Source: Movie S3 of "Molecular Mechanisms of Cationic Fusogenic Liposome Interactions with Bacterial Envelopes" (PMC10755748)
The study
The authors use high-resolution light microscopy and atomic force microscopy to examine how positively charged lipid nanoparticles interact with Gram-negative and Gram-positive bacteria and with model membranes.

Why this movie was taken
It is one of several recordings of single liposomes meeting single living bacteria. E. coli BL21 cells expressing GFP in the cytoplasm were fixed in place on poly-L-lysine-coated glass, and liposomes of DOPE and the cationic lipid DOTAP (1:1), about 184 nm across on average, were added. The liposome membrane carries the fluorescent lipid Rh-PE. Imaging is by highly inclined light-sheet illumination (HILO). The movie is a single greyscale panel; the signal is most likely Rh-PE, so brightness reports where the liposome lipid is, but the channel is not stated. 311 frames of 30 by 21 pixels; frame interval not given. The caption mentions a 1 µm scale bar.

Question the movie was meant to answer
What happens to the fluorescent lipid of an individual liposome when it meets a bacterium, where does the signal go, and how does its brightness change over time?

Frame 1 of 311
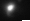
A single cationic liposome appears to hold nearly all of its lipid in one compact packet, at or near an E. coli cell that this channel does not outline. If the signal is Rh-PE, as is likely, the intense spot is the labelled membrane. Its slightly elongated shape cannot be read as the liposome's true form, because a vesicle of about 184 nm is blurred to the diffraction limit, and two touching liposomes would look similar.

The bacterium's envelope has an outer membrane faced with anionic lipopolysaccharide, a thin peptidoglycan wall and an inner membrane around the GFP-filled cytoplasm. DOTAP's positive charge should draw the liposome to that surface, while cone-shaped DOPE favours the strongly curved intermediates through which bilayers merge. The experiment asks what follows contact. A docked liposome should remain a bright point, whereas fusion with the outer membrane should let Rh-PE diffuse into it and spread along the cell. Spreading could also relieve any self-quenching and briefly raise the brightness; bleaching would only dim the spot in place.

A weak extension reaches from one side of the spot. It may be lipid already passing into the envelope, a second, dimmer particle, or out-of-focus light. One frame cannot establish docking or fusion.

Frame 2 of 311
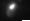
The liposome is still mobile: its packet of lipid moves by roughly a fifth of a micrometre between frames and stays compact. It has therefore probably not locked onto one site. It could be rolling or sliding on the bacterial surface, held by weak DOTAP–lipopolysaccharide contacts, or still diffusing close to it.

The weak extension noted earlier stays put as the liposome moves away, so it is not simply a tail carried by the vesicle, and drift of the whole field is unlikely. With the bright spot shifted, it appears as a faint arc around a slightly darker centre. That pattern would suit a little Rh-PE in a bacterial envelope seen edge-on at one end of the cell, since leaked cytoplasmic GFP should fill the interior instead. A dim neighbouring particle or out-of-focus light remains possible.

The packet tightens sharply as it moves: its bright area shrinks by about a quarter and the glow around it falls. The vesicle may have given up lipid, but coming into focus or slowing down would tighten it in the same way. The arc does not brighten in step, so these two frames cannot show that lipid went into the cell.

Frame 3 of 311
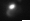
The liposome has almost stopped: its centre shifts by only about ten nanometres, against some two hundred in the previous interval, as expected if DOTAP's positive charge is beginning to hold it against the anionic envelope. One quiet interval cannot separate a lasting attachment from a pause in diffusion. The lipid packet keeps tightening and becomes rounder. Less motion during the exposure would do this, as would settling into focus or loss of lipid.

The faint arc keeps its place and brightness for a third frame, which strengthens the reading of a fixed structure, possibly lightly labelled envelope, over a passing particle. On the liposome's other flank, where the field was almost empty before, a weak haze appears that is several times larger than frame-to-frame noise. It may be the first Rh-PE reaching a new part of the envelope. One frame cannot separate that from a focus change, although the dim neighbouring signal stays level. The brightest part of the packet is at the display ceiling, so its loss cannot be measured exactly, and fusion is still not shown.

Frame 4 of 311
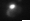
The liposome stays put for a second interval, its centre moving only a few tens of nanometres. This modestly favours attachment, probably DOTAP held by the anionic lipopolysaccharide, over a chance pause in diffusion. Its lipid remains one compact packet, slightly smaller again, so it looks docked rather than collapsed, though it may be losing a little label.

The weak haze on the liposome's other flank rises again by about as much as in the last interval and has a rounded outer limit, so it is a real gain. Together with the persistent arc, it spans roughly a micrometre and a half, which would fit one E. coli cell with the liposome sitting on its edge. Steady bleed-through from cytoplasmic GFP cannot explain a signal that was almost absent two frames ago. Rh-PE entering the envelope is the better reading, with a focus change as the main alternative. The arc was present from the start and has not brightened, so its label may have arrived earlier, and this liposome cannot yet be named as the source of all of it.

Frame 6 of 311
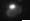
Lipid label is advancing through the bacterium's envelope from two directions while the liposome stays docked. On the flank where the haze appeared, the signal climbs by more than half in two frames and forms a curved band with a darker strip inside it. At the opposite end the labelled zone creeps along the lower edge of the cell, while the original arc loses its local peak. If this is Rh-PE, lateral diffusion would do both, feeding unlabelled envelope and draining the first labelled patch. The rim-like pattern favours envelope over cytoplasmic GFP bleed-through.

The two faint lobes are separated by a shallow notch on the side of the cell opposite the liposome. That is the stretch of envelope farthest along the surface from the contact, so the notch may simply be where label has not yet arrived. A constricting cell or two neighbours would also show two lobes.

The liposome could be feeding this through a small membrane connection. Its packet shrinks only slightly here, and its brightest part is still at the display ceiling, so the loss cannot be matched to the gain. A focus change remains possible.

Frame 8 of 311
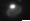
The bacterium now shows up as one continuous faint oval, about two micrometres long, as expected if lipid is spreading through a connected outer membrane. The notch between the two lobes fills in one frame after the last note and stays filled in the next, so a constricting cell or two neighbours now look unlikely. A single short rod with the liposome docked near its edge fits better, and the notch was the last stretch of envelope that the label reached.

The far end gains about a quarter in two frames, while the older arc at the opposite end dims slightly. Label is therefore evening out along the cell, from the end that had it first toward the end that had none. Steady bleed-through from cytoplasmic GFP would not move in this way. A small focus change could brighten part of the cell, but the dim neighbouring signal stays level. The weakly lit interior may be Rh-PE in envelope above and below the focal plane.

The liposome shifts by only a few tens of nanometres, and its packet loses a few percent of its signal as the cell gains. Partial lipid transfer through a small contact is therefore the likely reading, and a wholesale merger has not happened.

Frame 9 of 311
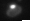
The bacterium takes up label in one of its largest single-frame gains so far, while the liposome loses a few percent. The rise is strongest at the far end and along the long side opposite the contact, the parts that were labelled last; the original arc stays level. The two ends now look about equally bright, as expected when lipid evens out by diffusion within one continuous outer membrane. The faint rim around a dimmer centre keeps the signal in the envelope rather than the cytoplasm.

The liposome moves only a few tens of nanometres along the cell edge, toward the end that was filling last. That is probably a tethered vesicle settling; it is too small to show the vesicle sinking into the envelope. Its packet is a little smaller and its core is about to drop below the display ceiling. Loss and gain in the same interval favour transfer, while collapse of the vesicle into the membrane has not occurred.

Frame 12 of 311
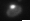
The liposome keeps giving up lipid as the bacterium gains it, as expected if a small connection lets lipid flow into the outer membrane. Its core drops below the display ceiling in these frames, so the fall can now be seen directly, while the cell's label rises by about a tenth in all parts. Bleaching could dim the packet but would not brighten the cell, and the dim neighbour stays much the same, which argues against a general change in illumination. A slight focus shift could still do both.

The gain is now shared by the near end, the far end and the side opposite the contact. Earlier the far side lagged the labelled end by several frames, so spreading took a visible time. With the ends level, the whole envelope rises together, and delivery from the vesicle probably now sets the pace. The vesicle barely moves and remains by far the brightest structure, so this is gradual, partial transfer.

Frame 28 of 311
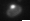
The liposome and bacterium have entered a slow phase: the vesicle stays docked at the same place on the cell edge, and the cell's label, which rose quickly in the first dozen frames, now climbs by only a few percent in sixteen. The lipid packet narrows and loses about twice that fraction, continuing its earlier loss. The cell's gain is clearest at the far end, where label arrived last.

The dim neighbouring signal hardly fades over the same frames, so bleaching of Rh-PE is unlikely to account for the vesicle's dimming alone, and the cell is still rising. A slow tail of the same transfer explains both. The connection has probably narrowed, or most of the lipid able to cross has already done so. A hemifused contact that shares only outer leaflets could do this, because the inner leaflet's lipid would stay behind, but these frames cannot resolve leaflets. The vesicle has not collapsed into the envelope.

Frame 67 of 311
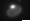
The liposome passes the last few percent of a slow transfer to the bacterium, and then the exchange levels off. For roughly the first half of these 39 frames the cell's label still creeps up around much of the rim as the packet narrows; after about frame 55 the cell stops gaining. The vesicle stays fixed to the same spot on the cell edge, so its attachment is lasting and not the pause in diffusion I once allowed for. DOTAP held by lipopolysaccharide would do this, as would a small membrane connection.

The packet shows no sudden drop, so the vesicle has neither burst nor merged wholesale. The label again reads as a rim around a dimmer interior, which keeps favouring Rh-PE in the envelope over GFP bleed-through. Bleaching should dim cell and vesicle by a similar fraction, yet the cell rises while the vesicle fades, so a little lipid was probably still crossing. A contact that has run out of lipid able to cross and a connection that has closed fit the levelling equally well.

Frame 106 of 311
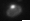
The docked liposome and the bacterium now change together and only slightly, with no second step of lipid release. The vesicle keeps its place on the cell edge and dims by about two percent, without any flare or abrupt fall that would mark dequenching or wholesale fusion. Its core is below the display ceiling, so a substantial loss would be easy to see.

The bacterium keeps a rim around a dimmer interior. Its long side away from the liposome may be slightly fainter, and local peaks along the rim shift from frame to frame, but these differences are about the size of the flicker. The cell dims by about the same fraction as the vesicle, so the share of label held by each no longer shifts. Slow bleaching of Rh-PE or drifting illumination acting on both is the simplest reading, and net transfer has stopped within what can be measured. Lipid already in the envelope appears to be retained, and does not gather around the contact.

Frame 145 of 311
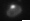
The liposome and the bacterium dim together, so Rh-PE bleaching or falling illumination at a stalled contact explains this stretch better than continued lipid transfer. The vesicle's peak sinks by about six percent, mostly in the second half of the interval. It neither flares nor drops abruptly, and it stays compact on the same spot at the cell edge.

The bacterium's label falls by a similar fraction, and the dim neighbouring signal does too, as a shared cause requires. The rim stands out from the interior as well as before, so there is no sign of lipid moving inward, although these frames could not resolve outer from inner membrane. A very slow trickle masked by the fading remains possible, yet no new label builds up beside the contact or along the cell. The envelope is dim but large, and its summed signal is at least as great as the spot's, so the docked remnant need not hold most of the label.

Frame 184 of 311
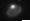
The liposome and bacterium remain in their stalled state for another 39 frames, with no visible step of lipid transfer. The vesicle stays compact at the same place on the cell edge. Its peak wavers by a few percent and ends about where it began, so the dimming I described in the last note does not steadily continue. The cell rises and falls with it, which points to illumination or focus varying and not to lipid moving back and forth. Bleaching of Rh-PE is very slow here, or hidden in that wavering.

The bacterium's rim stands out from a slightly dimmer interior, most clearly at its two ends. Local dark patches inside the cell come and go, and carry no biological meaning. With neither a gain along the envelope nor a separate loss from the vesicle, the contact probably passes little or no lipid now. A sealed hemifused patch or simple electrostatic docking of what remains could both hold the vesicle this way.

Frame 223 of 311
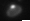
The docked liposome and the bacterium show no visible change in lipid distribution over another 39 frames. The vesicle stays compact on the same spot at the cell edge, and its peak rises and falls by only a few percent, in step with the cell. The bacterium keeps its faint rim around a slightly dimmer interior, and a weak smear beside the contact in the latest frame is no larger than the flicker.

This stability weakens the masked trickle I had kept open: with the vesicle now fading so little, there is probably little Rh-PE bleaching for a continuing inflow to hide behind, although a very small flow would still be lost in the noise. If the early rise was transfer, it was fast in the first dozen frames, tailed off over the next few dozen, and then stopped. The envelope appears to hold the lipid it received, while the vesicle keeps a bright remnant. A hemifused contact or electrostatic docking of that remnant still fits equally well.

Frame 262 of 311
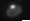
The docked liposome and the bacterium go through another 39 frames without a visible step of lipid transfer. The vesicle stays compact at the same place on the cell edge. Its peak wavers and ends a few percent lower, no more than its earlier fluctuations, so this is neither a release nor clear bleaching. The bacterium keeps its faint rim, clearest at the two ends, around a slightly dimmer interior. The side next to the vesicle looks a little weaker in the latest frame, but nearby frames vary by as much.

Lasting attachment without further mixing suggests that binding and merging are separate steps here, with merging the harder one. One guess is that lipopolysaccharide has neutralised the DOTAP at the contact, leaving the vesicle held but with little drive to open the connection further. The tightly packed lipopolysaccharide leaflet could also resist lipid entry. Neither can be tested with this signal, and hemifusion and simple docking remain indistinguishable.

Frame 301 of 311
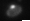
The bacterium changes in one place over these 39 frames: the end that carried the first arc brightens by about a tenth, gradually and well beyond the flicker, while the far end stays nearly level. The vesicle stays compact on the same spot and its peak hardly changes, so its loss does not obviously pay for the gain. A little Rh-PE may be gathering at that cell end, or a dim particle may have settled there. A slight tilt of the cell is also possible, since the edge at that end moves outward by about a fortieth of a micrometre.

The persistent spot also limits what the contact can be. A 184 nm vesicle has roughly a tenth of a square micrometre of membrane, against several for this cell. Through an open connection, freely diffusing Rh-PE should drain almost completely into the envelope, so a lasting open fusion pore is unlikely. Hemifusion could drain only the outer leaflet, about half the label. The spot lost roughly a third to a half of its signal in the early phase, allowing for the clipped core, so a brief hemifusion that halted fits well, though focus may account for part of that loss.

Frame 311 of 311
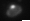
The liposome and bacterium end attached, with no further visible exchange of lipid between them. Over the last ten frames the vesicle keeps its place and compact peak. The cell end that brightened recently stays brighter than the other, so that change lasts to the end; elsewhere the rim varies only within flicker.

Across the movie, the vesicle moves briefly and docks within a few frames. The envelope label spreads from one end of the cell to the other over roughly the first dozen frames while the spot shrinks, creeps up until about frame 55, and then stays on a plateau with slow shared fading. That sequence fits fast electrostatic capture, then a limited lipid transfer that stalled. Some label was present at the start, so earlier liposomes may have supplied part of it, and a focus change could explain part of the early change.

My argument against an open pore assumed a single-walled vesicle. A multilamellar liposome or a small cluster could fuse one membrane and leave the rest as this spot, so partial fusion remains possible alongside hemifusion. Delivery of contents cannot be judged from this signal.

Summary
The cationic liposome meets an E. coli cell, attaches, and probably shares part of its lipid before the contact stalls. It shifts about 0.2 µm between frames 1 and 2, then stays near one site at the cell edge from about frame 3, probably through DOTAP bound to anionic lipopolysaccharide. From frames 1 to 12 the packet of presumed Rh-PE shrinks while label spreads around the bacterium, from the end that had it first to the far end. A slow tail follows to about frame 55. After that vesicle and cell mostly waver and fade together, except that the first-labelled end brightens by about a tenth after roughly frame 262.

The envelope is dim but large. By frame 28 its summed signal is at least as large as that of the remaining spot, so the transfer was not trivial. Between frames 4 and 12 the spot loses roughly a quarter of its signal and the cell gains a comparable amount. Clipping of the core in the first frames, focus, quenching and an unknown display curve prevent a firm balance. No frame interval is given, so rates are unknown.

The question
The movie answers this largely. Lipid signal probably passes into the bacterial envelope and spreads around it, while the rest stays as a docked spot. Frames 2 to 12 show the cell gaining as the spot shrinks; frames 67, 184 and 311 show the plateau. The far end is almost unlabelled in frames 1 and 2, so steady GFP bleed-through cannot make the outline. The dim neighbouring signal stays level during the rise, which argues against a large focus change. The spot never flares visibly, although the clipped core could hide early dequenching.

Two companion recordings bracket this one. In S2 a spot persists for more than 400 frames with little loss and no visible cell outline, though its dark levels are cut off. In S4 the envelope label doubles over about 100 frames as the spot collapses to a remnant. This movie lies between them. Hemifusion and partial fusion of a multilamellar liposome or cluster are not separated, and the label present at the start may have come from another liposome.

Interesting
Transfer starts quickly, slows and stops, leaving a lasting remnant. The spot loses roughly a third to a half of its signal by frame 28, near what draining one leaflet would give. I am moderately sure of the arrest and unsure of its cause. Dithionite quenching of NBD-lipid in outer leaflets, a contents dye and cryo-electron tomography could separate hemifusion from an unfused inner vesicle.

The label visibly travels. The side of the cell opposite the contact is reached last, at about frame 7, from both directions, and most of the rim nears its plateau by frames 10 to 12. Lateral spread is therefore resolved here and is not much faster than delivery. A fluorescent lipid analogue in the E. coli inner membrane diffuses at about 0.6 to 2.7 µm² per second [PMC4276291], while lipopolysaccharide in the outer membrane is strongly confined [PMC13043748]. With the frame interval known, the travel time could suggest which kind of leaflet carries Rh-PE.

One end of the cell carries a faint arc from the first frames, before stable docking, and the same end brightens again at the close. Earlier contact by this liposome or another may have labelled it, perhaps priming the envelope by neutralising charge or loosening lipopolysaccharide. My confidence is low, because a dim particle or a slight tilt of the cell could mimic either change. Imaging before liposomes are added, then delivering two differently labelled batches, would test this.

